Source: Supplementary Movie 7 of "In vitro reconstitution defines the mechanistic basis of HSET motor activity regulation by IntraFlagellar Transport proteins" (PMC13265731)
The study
The authors work without cells, mixing purified proteins to ask whether and how intraflagellar transport (IFT) proteins affect HSET (KIFC1), a human kinesin-14 motor that moves toward microtubule minus ends and can crosslink microtubules.

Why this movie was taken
It belongs to an assay of many microtubules and motors together, viewed at low magnification. Taxol-stabilised microtubules made from pig brain tubulin (equivalent of 2.5 µM tubulin) are mixed with GFP-HSET pre-incubated with IFT52/70 (mouse IFT52, human IFT70) at a 1:2 ratio, then sealed in a flow chamber. The figure legend gives 50 nM HSET and 100 nM IFT52/70; the methods give 100 and 200 nM. A companion movie has HSET alone. Single panel, widefield fluorescence, 10x objective, 32 °C. Only fluorescent tubulin is shown (greyscale); HSET and IFT52/70 are not visible. Imaging starts about 1 min after mixing. One frame every 1.5 min; the printed clock runs from 0 to 30 min. Scale bar 200 µm.

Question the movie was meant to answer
Does the arrangement of the microtubules change over 30 min with HSET and IFT52/70 present, and if so, how and when?

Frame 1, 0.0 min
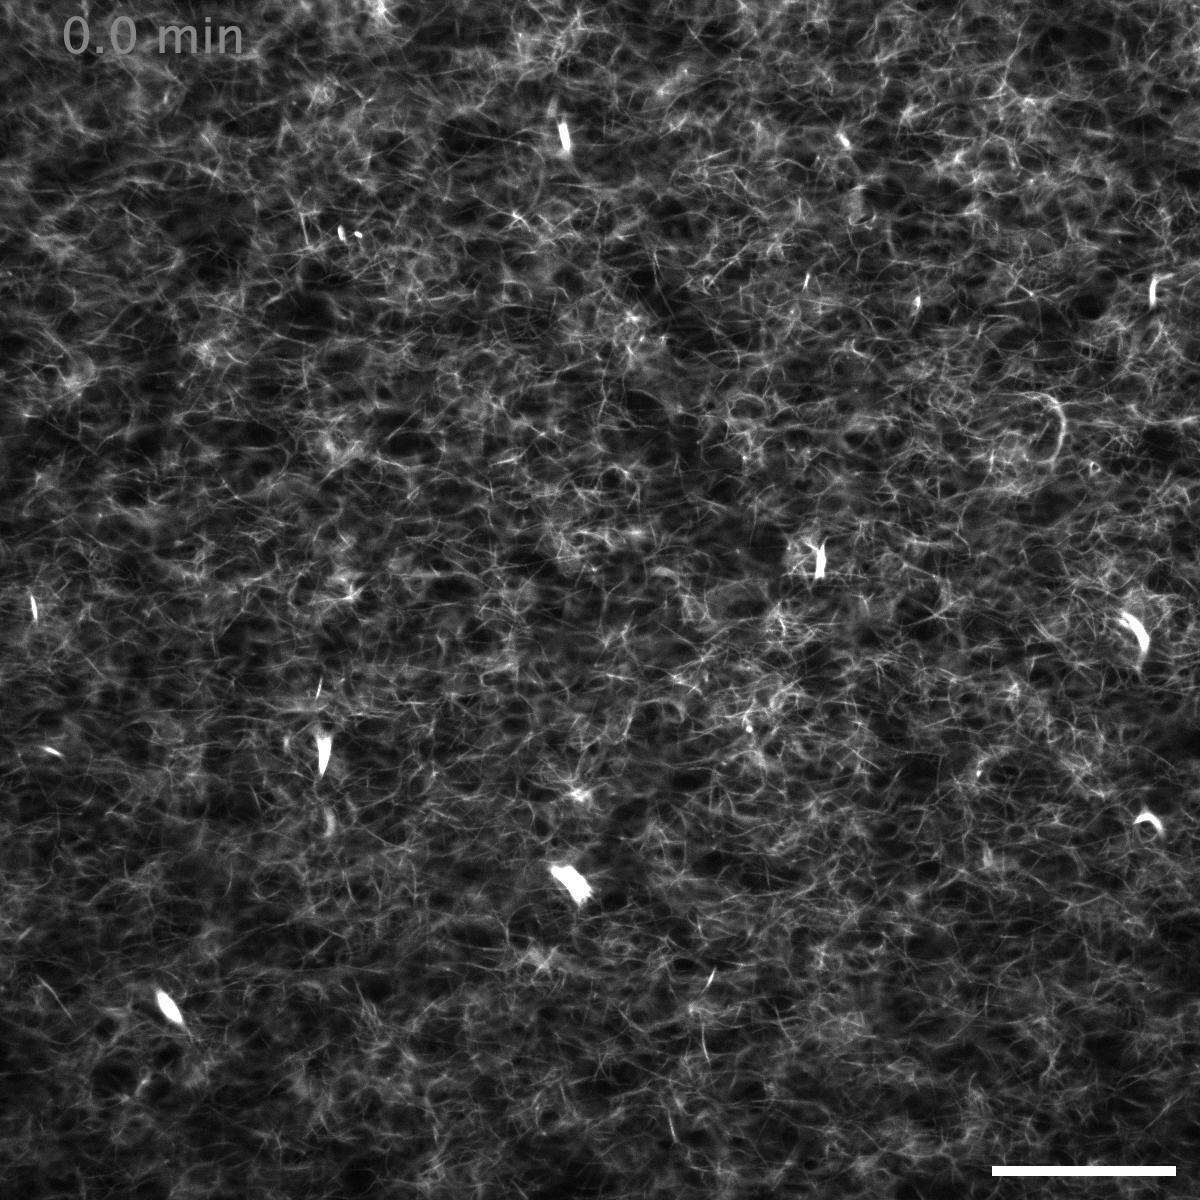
The system is a minimal active network: taxol-stabilised microtubules, which neither grow nor shrink appreciably, and HSET, which can rearrange them. HSET's motor domains step toward minus ends, presumably fuelled by ATP in the buffer, while its tail holds a second microtubule. In other reconstitutions, the kinesin-14 Ncd slides antiparallel microtubules and locks parallel ones in place [PMC7244531]. HSET gathers dynamic microtubules into asters or contractile networks [PMC6198040]. With preformed, non-growing microtubules it made only bundles, unless soluble tubulin or beads clustered the motors [PMC6037785]. IFT52/70, a pair from the IFT-B complex, has no motor activity, but a larger IFT-B complex containing it binds HSET directly [PMC7271317]. It could therefore cluster motors, strengthen crosslinking or alter stepping, so the experiment asks whether the mixture reorganises the network, with HSET alone as the comparison.

About a minute after mixing, the microtubules form a continuous mesh across the field, with only small gaps. Orientations are broad, with a weak bias toward one shared axis that probably comes from filling the chamber. Visible strands are probably thin bundles as well as single filaments, so some crosslinking may already have begun. In a few places strands converge on a brighter focus, as in the radiating cluster in the close-up, which could be an early aster or chance overlap. The scattered, very dense rods and wedges, some about 50 µm long, are tightly packed microtubules. They may be clumps from the stock or fast-formed bundles; one frame cannot tell. There is no large-scale pattern yet.

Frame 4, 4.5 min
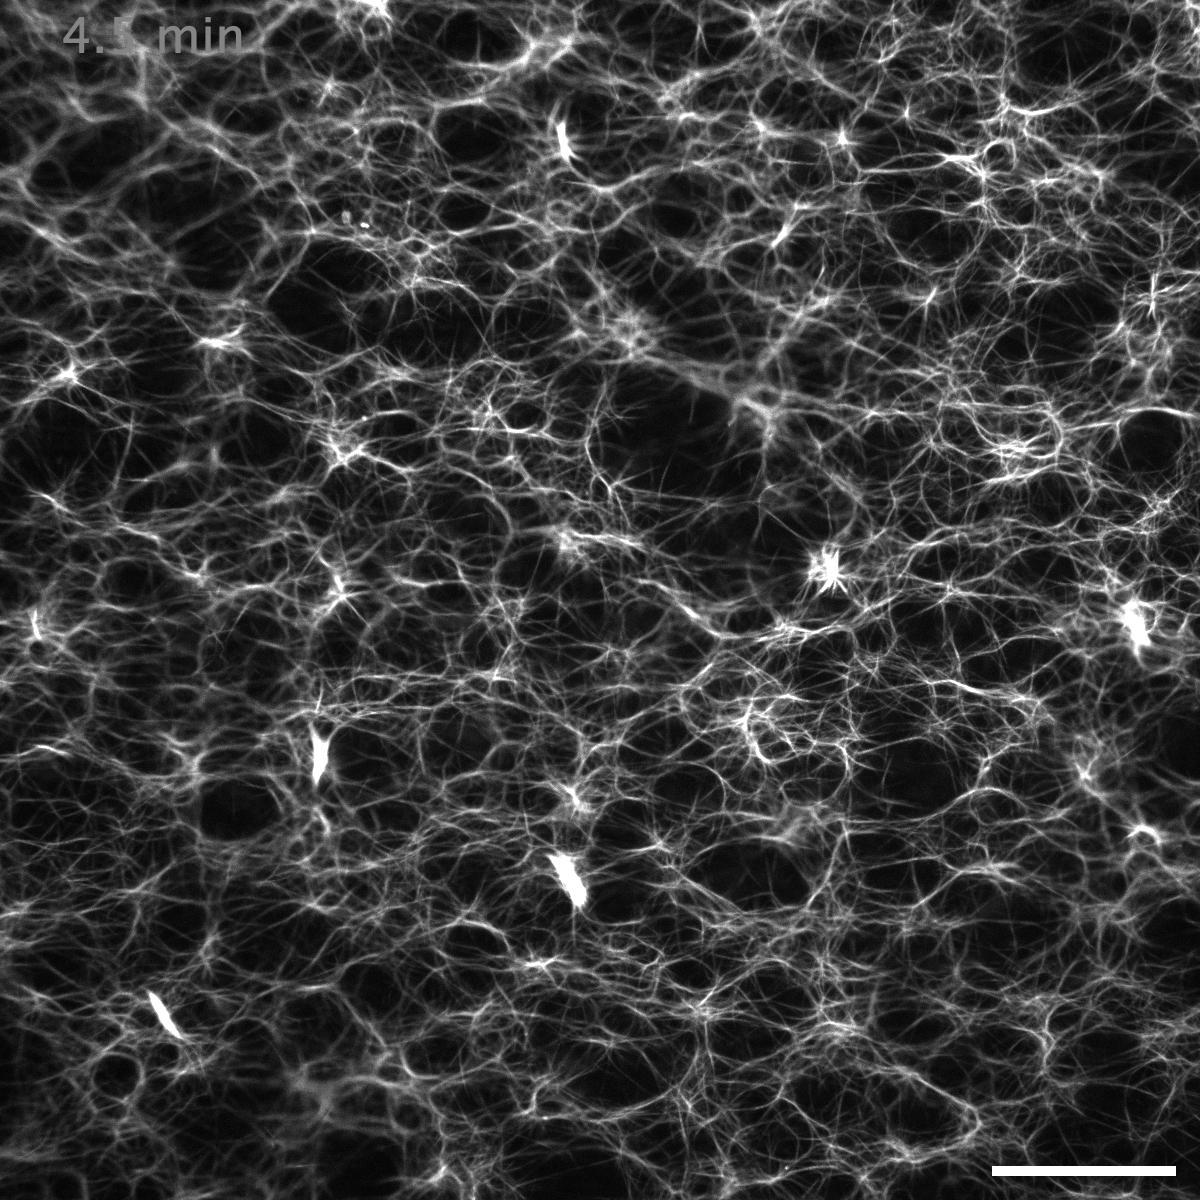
The microtubules are being gathered into a coarser, connected network: neighbouring filaments zip into thicker bundles, bundles meet at dense nodes, and the spaces between them empty. Gaps are slightly wider by 1.5 min, clear at 3 min, and by 4.5 min the largest is roughly 150 µm across. Because taxol-stabilised polymer should change little in amount, the brighter strands and darker gaps mainly report redistribution rather than growth. HSET crosslinking and minus-end-directed stepping would explain this, probably pulling filaments together and drawing minus ends into the nodes, although polarity is not visible.

Several nodes now radiate filaments like small asters, and one dense rod has become a spiky star. Most nodes stay near their starting places and remain linked, so contraction is still local, perhaps because bundles pull against one another. The original rods persist with few comparable new ones, favouring pre-existing clumps that now recruit filaments. IFT52/70's contribution cannot be judged without the HSET-alone movie.

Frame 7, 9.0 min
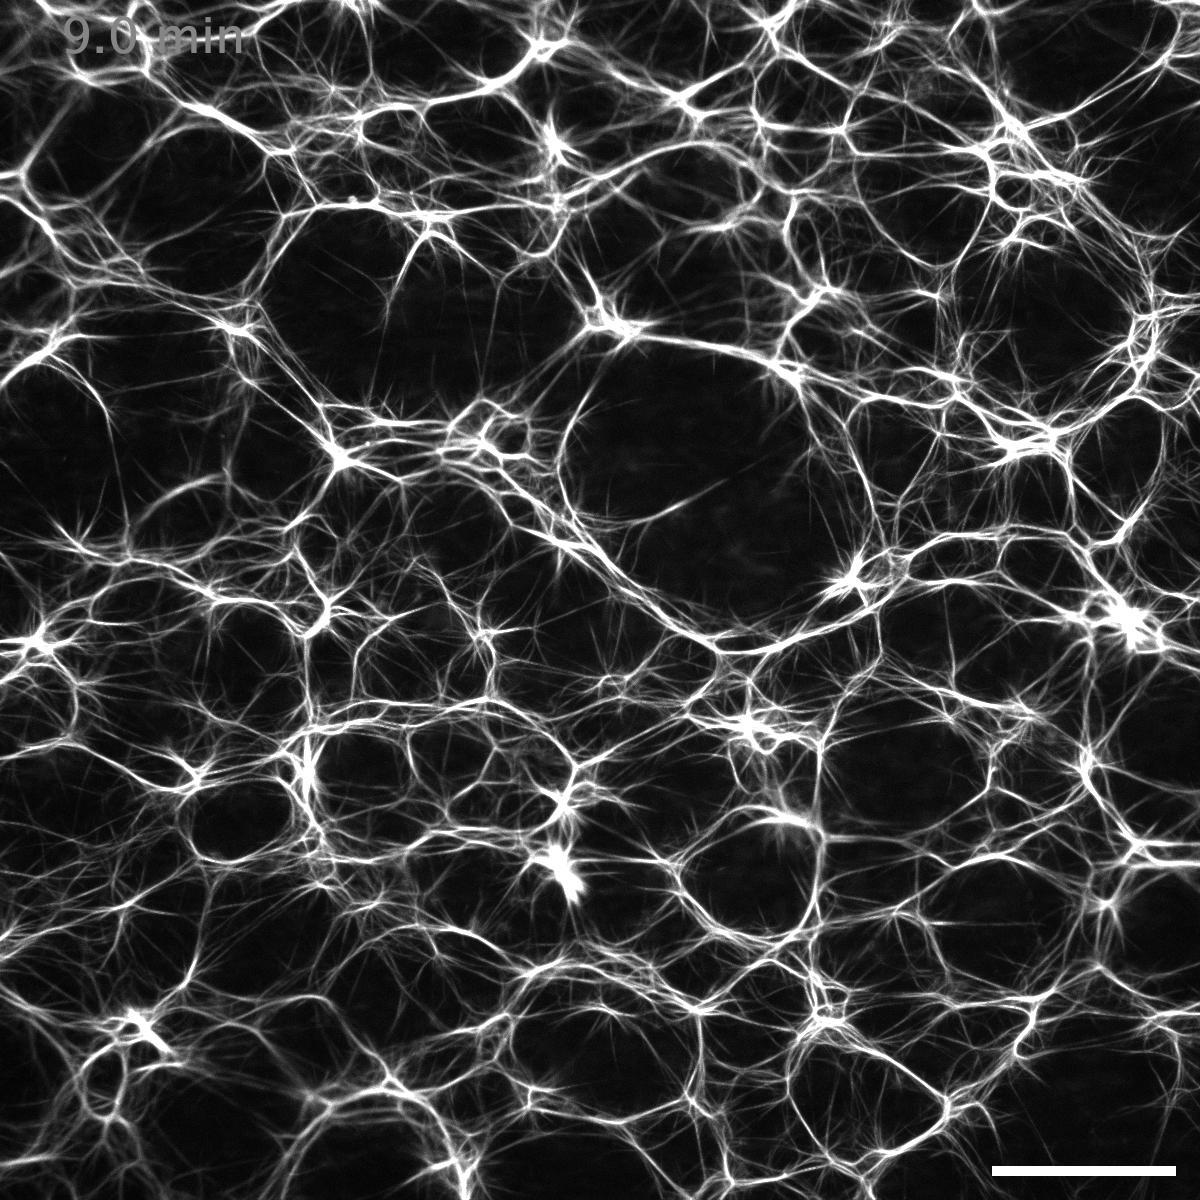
The network is coarsening into a foam-like web, as fine filaments keep zipping into shared bundles and the meshwork inside each gap is swept onto its borders. The change is progressive in every frame. The largest gap, near the centre, opens to roughly 330 µm, and its blurred upper border condenses into one sharp cable; that sharpening could also reflect the network flattening or a focus shift. Some crossing strands are lost, and one bundle reaching into this gap from the lower border has thinned toward its far end to a bare hairline, so it hardly bridges the gap any more. Lost links probably help gaps merge.

Many bundles run nearly straight between nodes, suggesting tension, yet the main nodes shift little. Opposing pulls across a connected network would explain this: HSET's work goes into local bundling and rearrangement rather than overall collapse. Bristly filaments radiate from nodes, consistent with minus-end gathering, though polarity remains unseen. Several dense rods have become splayed nodes, so these clumps are being remodelled or incorporated rather than simply persisting.

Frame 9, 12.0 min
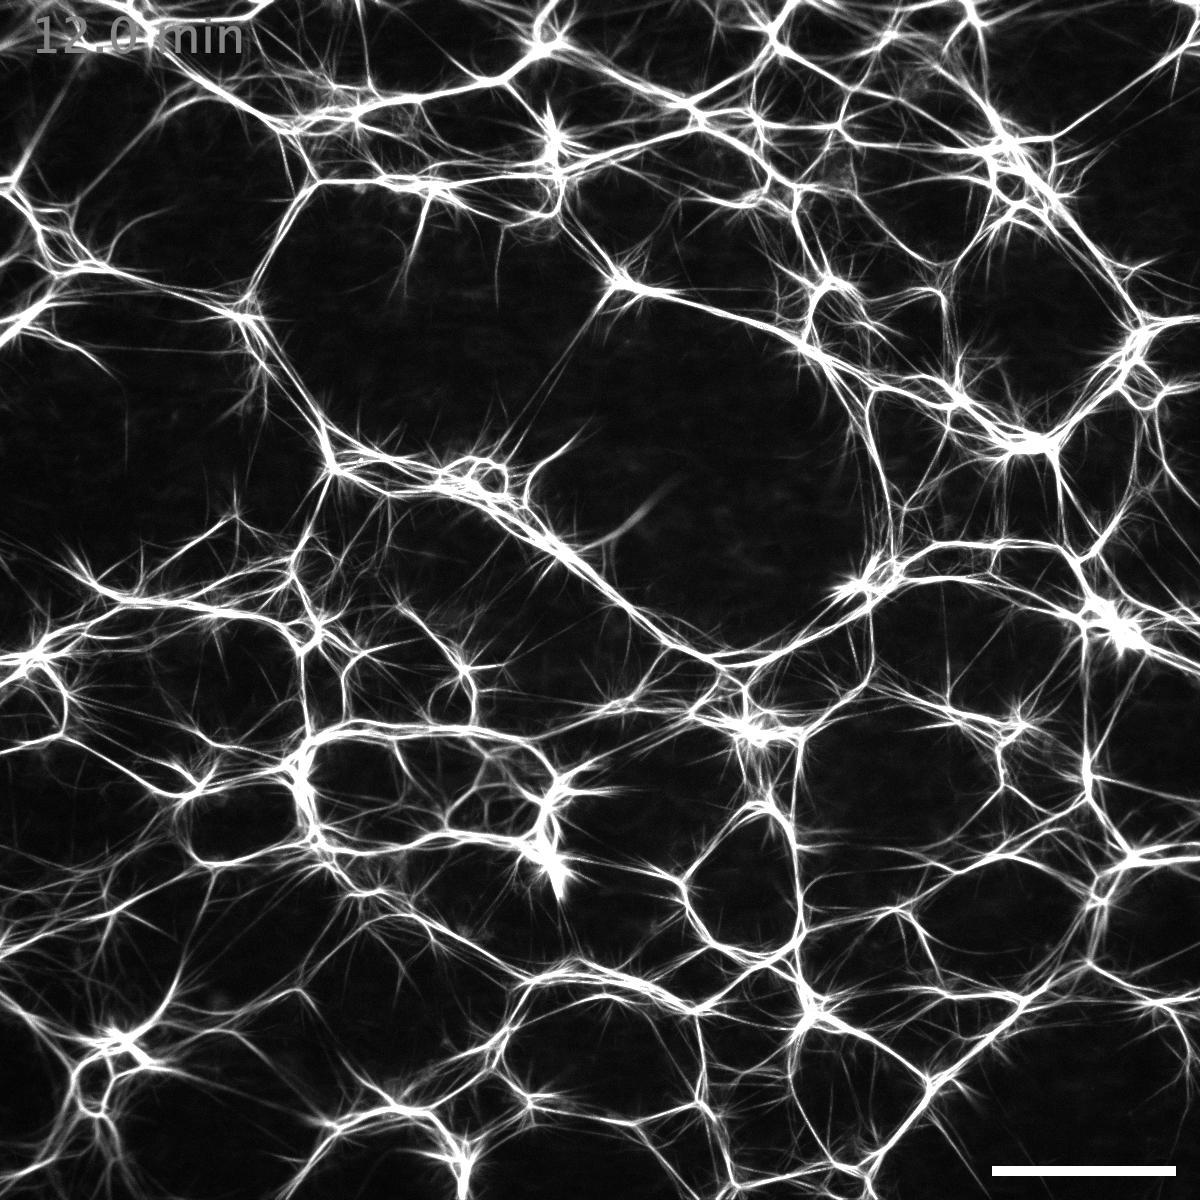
The web is now coarsening by losing connections as well as by zipping. Between the large central gap and its neighbour, an arching bundle that reached almost to the upper node at 9 min ends freely by 10.5 min and is a short stub on the lower cable by 12 min. The bundle that dwindled to a hairline inside the central gap is also free by 10.5 min and then shortens toward the cable. Only thin, straight strands still divide the two spaces, which together span roughly 650 µm. This slow withdrawal over minutes suits HSET zipping a detached bundle into its neighbour better than an elastic snap. Bending out of focus contributes, because the freed tip blurs as it shortens.

The parallel strands of the lower cable close into a tighter bundle, and loose filaments beneath it clear. Nodes are beginning to move: several shift by about 15–40 µm, and the upper node travels about 50 µm away from the lower cable, mostly after the arching bundle has let go. As links fail, the balance of pulls probably changes and junctions are drawn along the remaining cables. The thin strands still joining that node to the lower cable must lengthen or slide to allow this. The network still spans the field, so there is no global collapse.

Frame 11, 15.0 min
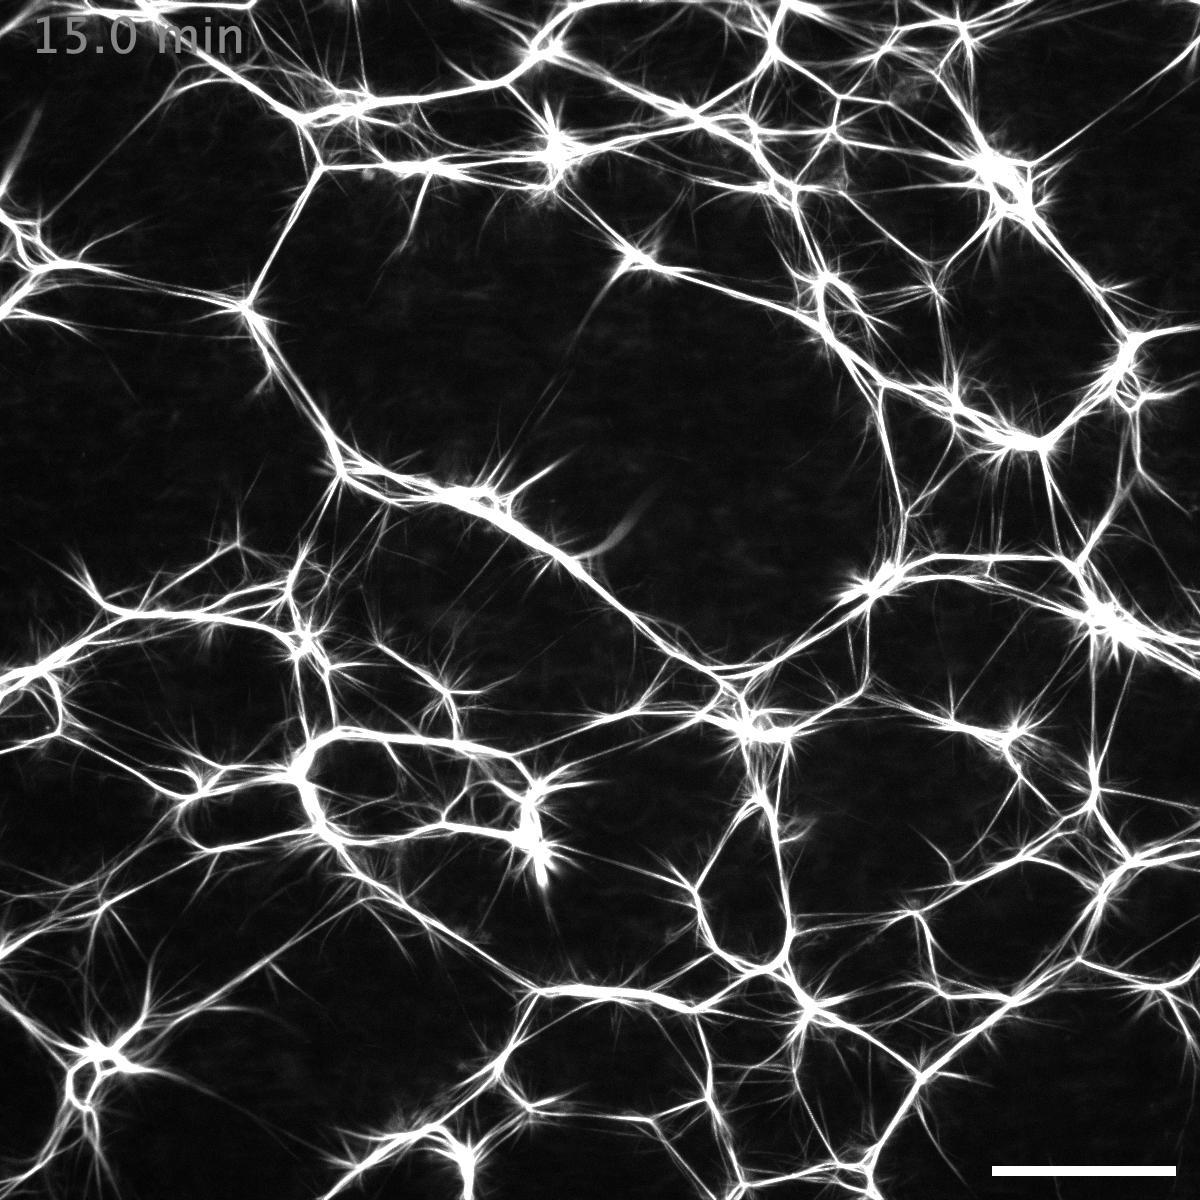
The web is now condensing its existing cables and nodes while its weakest links give way. HSET probably zips the parallel strands within a cable into tighter contact. The lower border of the central gap loses most of its small loops and becomes nearly solid, and another split cable farther below fuses into one. Junctions compact in the same way: a large open, ring-like node largely fills in to a dense focus, and neighbouring foci merge, as expected if motors keep drawing filament ends together, though polarity is still unseen.

The thin strands crossing the central gap dim step by step but still join the upper node to the lower cable at 15 min, straight and faintest near mid-span. Over the same 3 min that node moves about 30 µm farther from the lower cable. The link therefore thins while its ends are being drawn apart, which fits filaments sliding out of a shrinking overlap; fewer filaments in the strand would also explain it. Links elsewhere thin too, including one running down from the lower cable's left end. Most major cables still hold, so contraction remains distributed, without global collapse.

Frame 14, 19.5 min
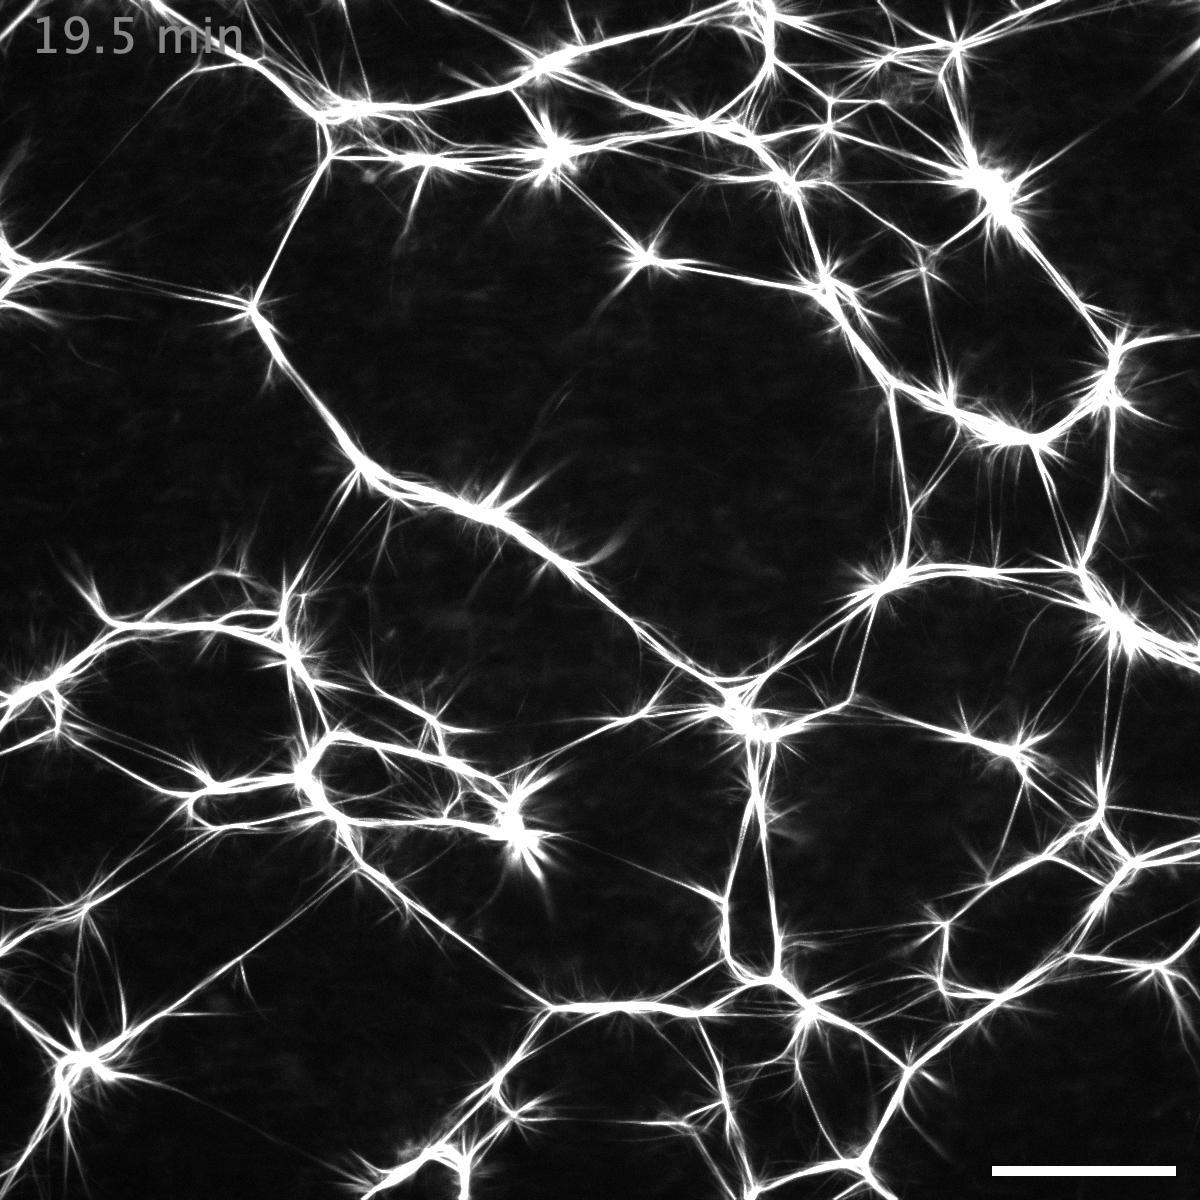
The web is now tightening around fewer, stronger links. The last strand across the central gap parts between 15 and 16.5 min, so the two spaces become one, roughly 700 µm across. It leaves a blurred tuft on the upper node and a thin remnant on the lower cable. The remnant stays fairly straight until 18 min and has curled by 19.5 min, as a strand no longer held at its far end would. The upper node hardly responds, moving less than 10 µm over these 4.5 min after about 80 µm in the previous 6. The strand was therefore probably bearing little load by the time it parted, and most of the rebalancing of pulls happened while it was thinning.

Small loops are closing as HSET probably zips their facing sides together. The loop below the central junction narrows from about 100 to 50 µm, with its sides converging toward the top. The ring-like node at lower left closes between 16.5 and 18 min, and the central junction fills in to a dense focus. A wedge-shaped node becomes more aster-like, supporting inward gathering of ends without revealing their polarity.

A splayed link at lower left draws into one thin, straight strand, suggesting tension as well as zipping. Most major cables stay connected, so contraction continues locally, without global collapse.

